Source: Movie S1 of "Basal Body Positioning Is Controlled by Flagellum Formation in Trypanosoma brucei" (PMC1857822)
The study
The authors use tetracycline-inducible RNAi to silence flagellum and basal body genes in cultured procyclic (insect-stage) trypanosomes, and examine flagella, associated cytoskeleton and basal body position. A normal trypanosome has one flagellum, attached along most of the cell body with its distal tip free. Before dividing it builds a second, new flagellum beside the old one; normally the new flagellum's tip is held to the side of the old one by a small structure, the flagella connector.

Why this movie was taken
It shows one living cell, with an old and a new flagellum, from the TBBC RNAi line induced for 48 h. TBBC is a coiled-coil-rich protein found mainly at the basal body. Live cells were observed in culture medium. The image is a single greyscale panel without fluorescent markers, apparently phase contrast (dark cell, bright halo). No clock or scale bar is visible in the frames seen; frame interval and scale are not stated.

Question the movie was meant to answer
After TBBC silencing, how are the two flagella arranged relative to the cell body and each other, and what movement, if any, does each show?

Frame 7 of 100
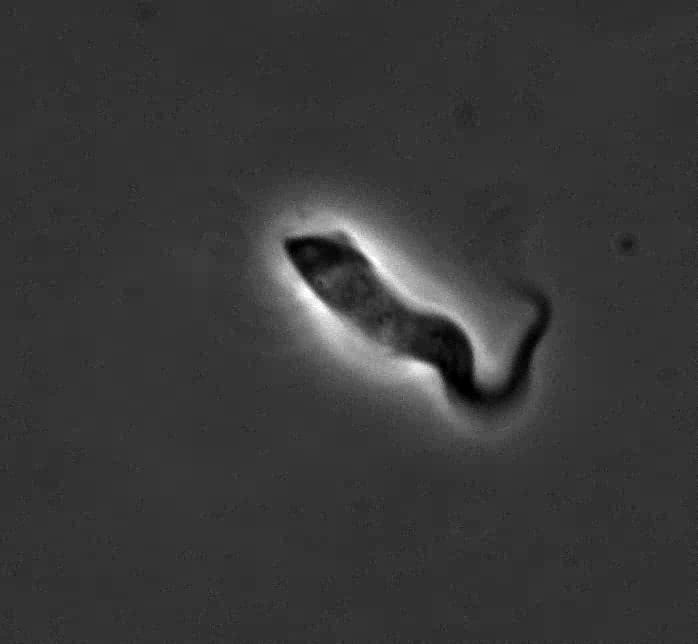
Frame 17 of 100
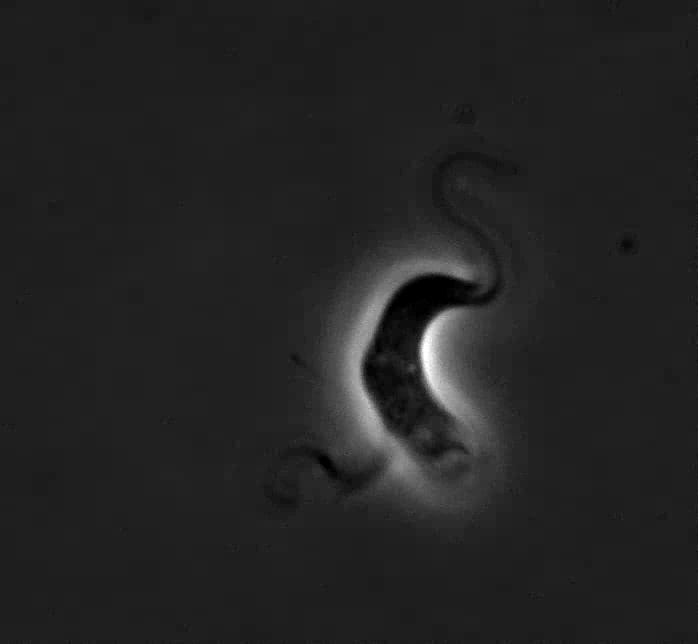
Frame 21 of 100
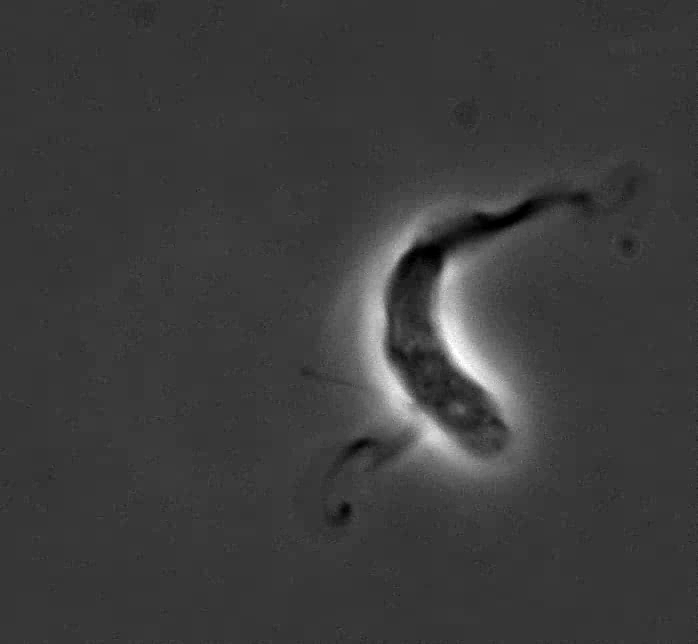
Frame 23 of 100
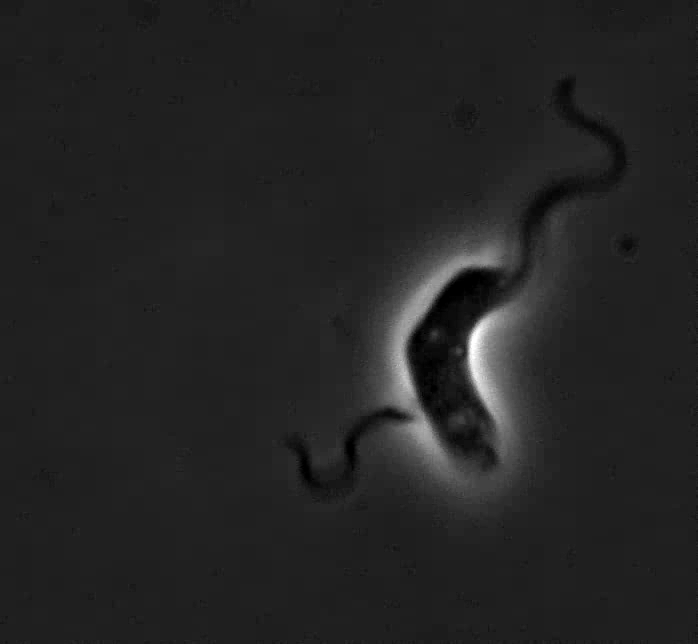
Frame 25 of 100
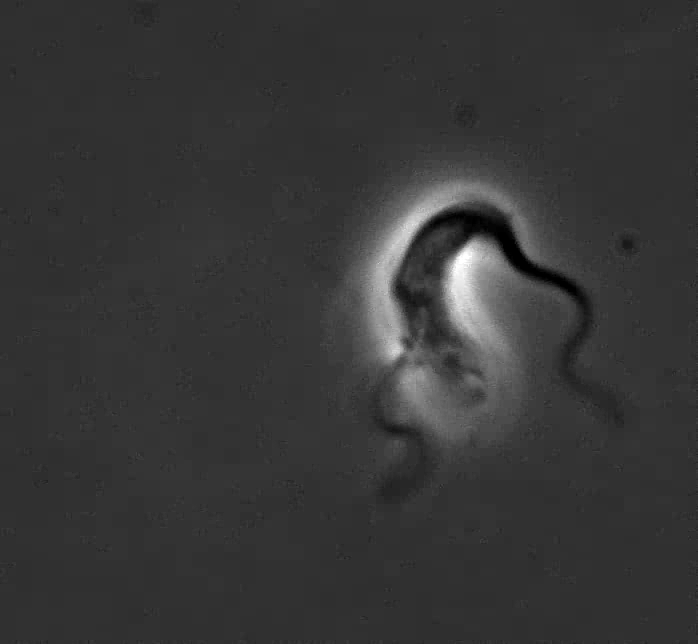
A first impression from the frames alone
A straight, thin, knob-tipped thread is a lasting cell structure separate from both flagella. Seen: a fine thread shows in frames 3, 12, 17, 21, 28, 66, 71, 74, 77 and 91-97, with a likely piece in frame 32. It often ends in a small dark knob. It stays on the new-flagellum side through the half-turn rolls and stays straight while the new flagellum changes shape, so it is probably rooted in the cell and passive. Inference: a bare membrane tether with nothing holding its free end would be expected to go slack or retract, so lasting straightness suggests an internal filament, a glass-stuck tip or a dragged knob. It could be unattached attachment-zone material, a drawn-out connector or membrane remnant, an abortive flagellum or adhering debris. If it is attachment-zone or connector material, it would show where the missing link went.

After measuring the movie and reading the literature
A thin knobbed thread beside the loose flagellum
In one filmed trypanosome whose new flagellum has come loose, a very thin, knob-tipped thread is visible in 30 of 100 frames, travels with the cell and hardly bends, and points back to about where that flagellum leaves the cell; what it is made of and why it is there are untested.

What cannot be tested here comes first. This is one cell in one movie of the mutant, with no labels, and neither of the two control movies is a fair count. So the cause, the composition and any link to TBBC loss are untested.

What is seen is a third, much finer projection on a trypanosome that should have only two flagella. A nearly straight dark thread, often knob-tipped, is visible in 30 of 100 frames between frames 3 and 97. In 70 frames it is not identified, including frames 40-55 and 79-90, so its persistence is inferred from its repeated return in the same place. In 10 frames measured it is 7-15 grey levels darker than its surroundings, above every matched random line in 9 of the 10; it is thinner and 2-4 times fainter than the flagella.

It travels with the cell. Its tip covers about 195 pixels while glass specks stay put. In 11 measured frames its direction spans 156 degrees in the picture but only 21-44 degrees from the flank, outward and forward; one of these frames, after a roll, shows it on the opposite hand. Length from exit to tip is 128 +/- 13 pixels, perhaps 8 um.

The root is in the halo. Continued inwards, 15 straight fits pass within 0-18 pixels of the new flagellum's exit, but 11 of 15 miss on the same side, the marks were not blind and no chance level was computed. A bead often lies at the exit. Origin at the pocket mouth, or at the base of the new flagellum itself, is likely but inferred, so "separate from both flagella" is shown only for the visible part. The thread is not perfectly stiff: it bends in frame 77, and by eye in 94. Straightness does not prove an internal filament, since drag on the knob could keep a tube taut.

The most economical reading is a membrane nanotube with a terminal bead. Nanotubes near the flagellar pocket are reported by scanning EM in silenced insect-stage cells (PMC5352147); only the live view of this long, knobbed example is left as new. Adhering debris is a serious rival. Attachment-zone material is less likely, because the new filament is short after TBBC silencing (median 1.8 um); no connector was recognised in 7 of 7 disconnected cells.

All TBBC figures were opened (Figs 5, 6, S2) and none shows the thread; the text read does not mention it. Neither control movie shows it, which is weak evidence. A membrane dye with attachment-zone and tubulin labels, counted in induced and uninduced cells, would decide.

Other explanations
1. Adhering foreign fibre or debris, stuck near the exit: about 25%. For: loose specks in the field, knob could be a particle, root unseen, only one cell. Against: stable angle to the flank and stable length over 11 frames.
2. Thread with an internal cytoskeletal filament (unattached attachment-zone filament, microtubules, or a drawn-out remnant of a lost contact): about 15%. For: near-straightness; these cells lose flagellum attachment. Against: after TBBC silencing the new attachment-zone filament is short (3.9 um mean, 1.8 um median at 48 h, Table 2) and appears close to the old one; no connector was recognisable in 7 of 7 disconnected cells.
3. Abortive thin extra flagellum or empty flagellar sleeve: about 9%. For: origin near the exit. Against: no beat seen, much fainter, none reported.
4. Optical or compression artefact: about 1%. Against: 9 of 10 frames exceed every matched null line.
5. Tip anchored to the glass: rejected.

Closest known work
Nearest: PMC5352147 (opened, passages; its figure not viewed). Same: nanotubes near the flagellar pocket of insect-stage T. brucei, in silenced cells; it also cites bloodstream-form nanotubes from the flagellar membrane that break into vesicles. Differs: fixed cells, other genes. What is left as new: a live view, in one TBBC-silenced cell, of a long, near-straight, knob-tipped thread keeping its angle to the body. I could not compare lengths or knobs.
PMC4870996 (opened, passages): flagellar fusion between two cells; mentions the same bloodstream nanotubes.
PMC5955550 and PMC10652038 (opened, passages): membrane dye and pocket-neck protein; nothing matching in the passages returned.
PMC4731218 (not opened, abstract): structure of the connector.
The primary bloodstream nanotube paper was not found by my searches.

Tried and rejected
Glass-stuck tip: rejected. Direction set by the surrounding fluid: disfavoured by the angle spread, though all but one measured frame share the same roll. First null test: in it up to 48% of control lines equalled or exceeded the thread, because lines crossed flagella and the body; replaced by a masked test that still has one leak in frame 56. First widths (11-17 px) were inflated by window noise; replaced. Every-frame tracking was not possible, so marks are by hand and not blind. Chance level of convergence on the exit was not tested. Posterior knob as a second thread: no shaft resolved. Searches on TBBC, streamers and filopodia gave no match.

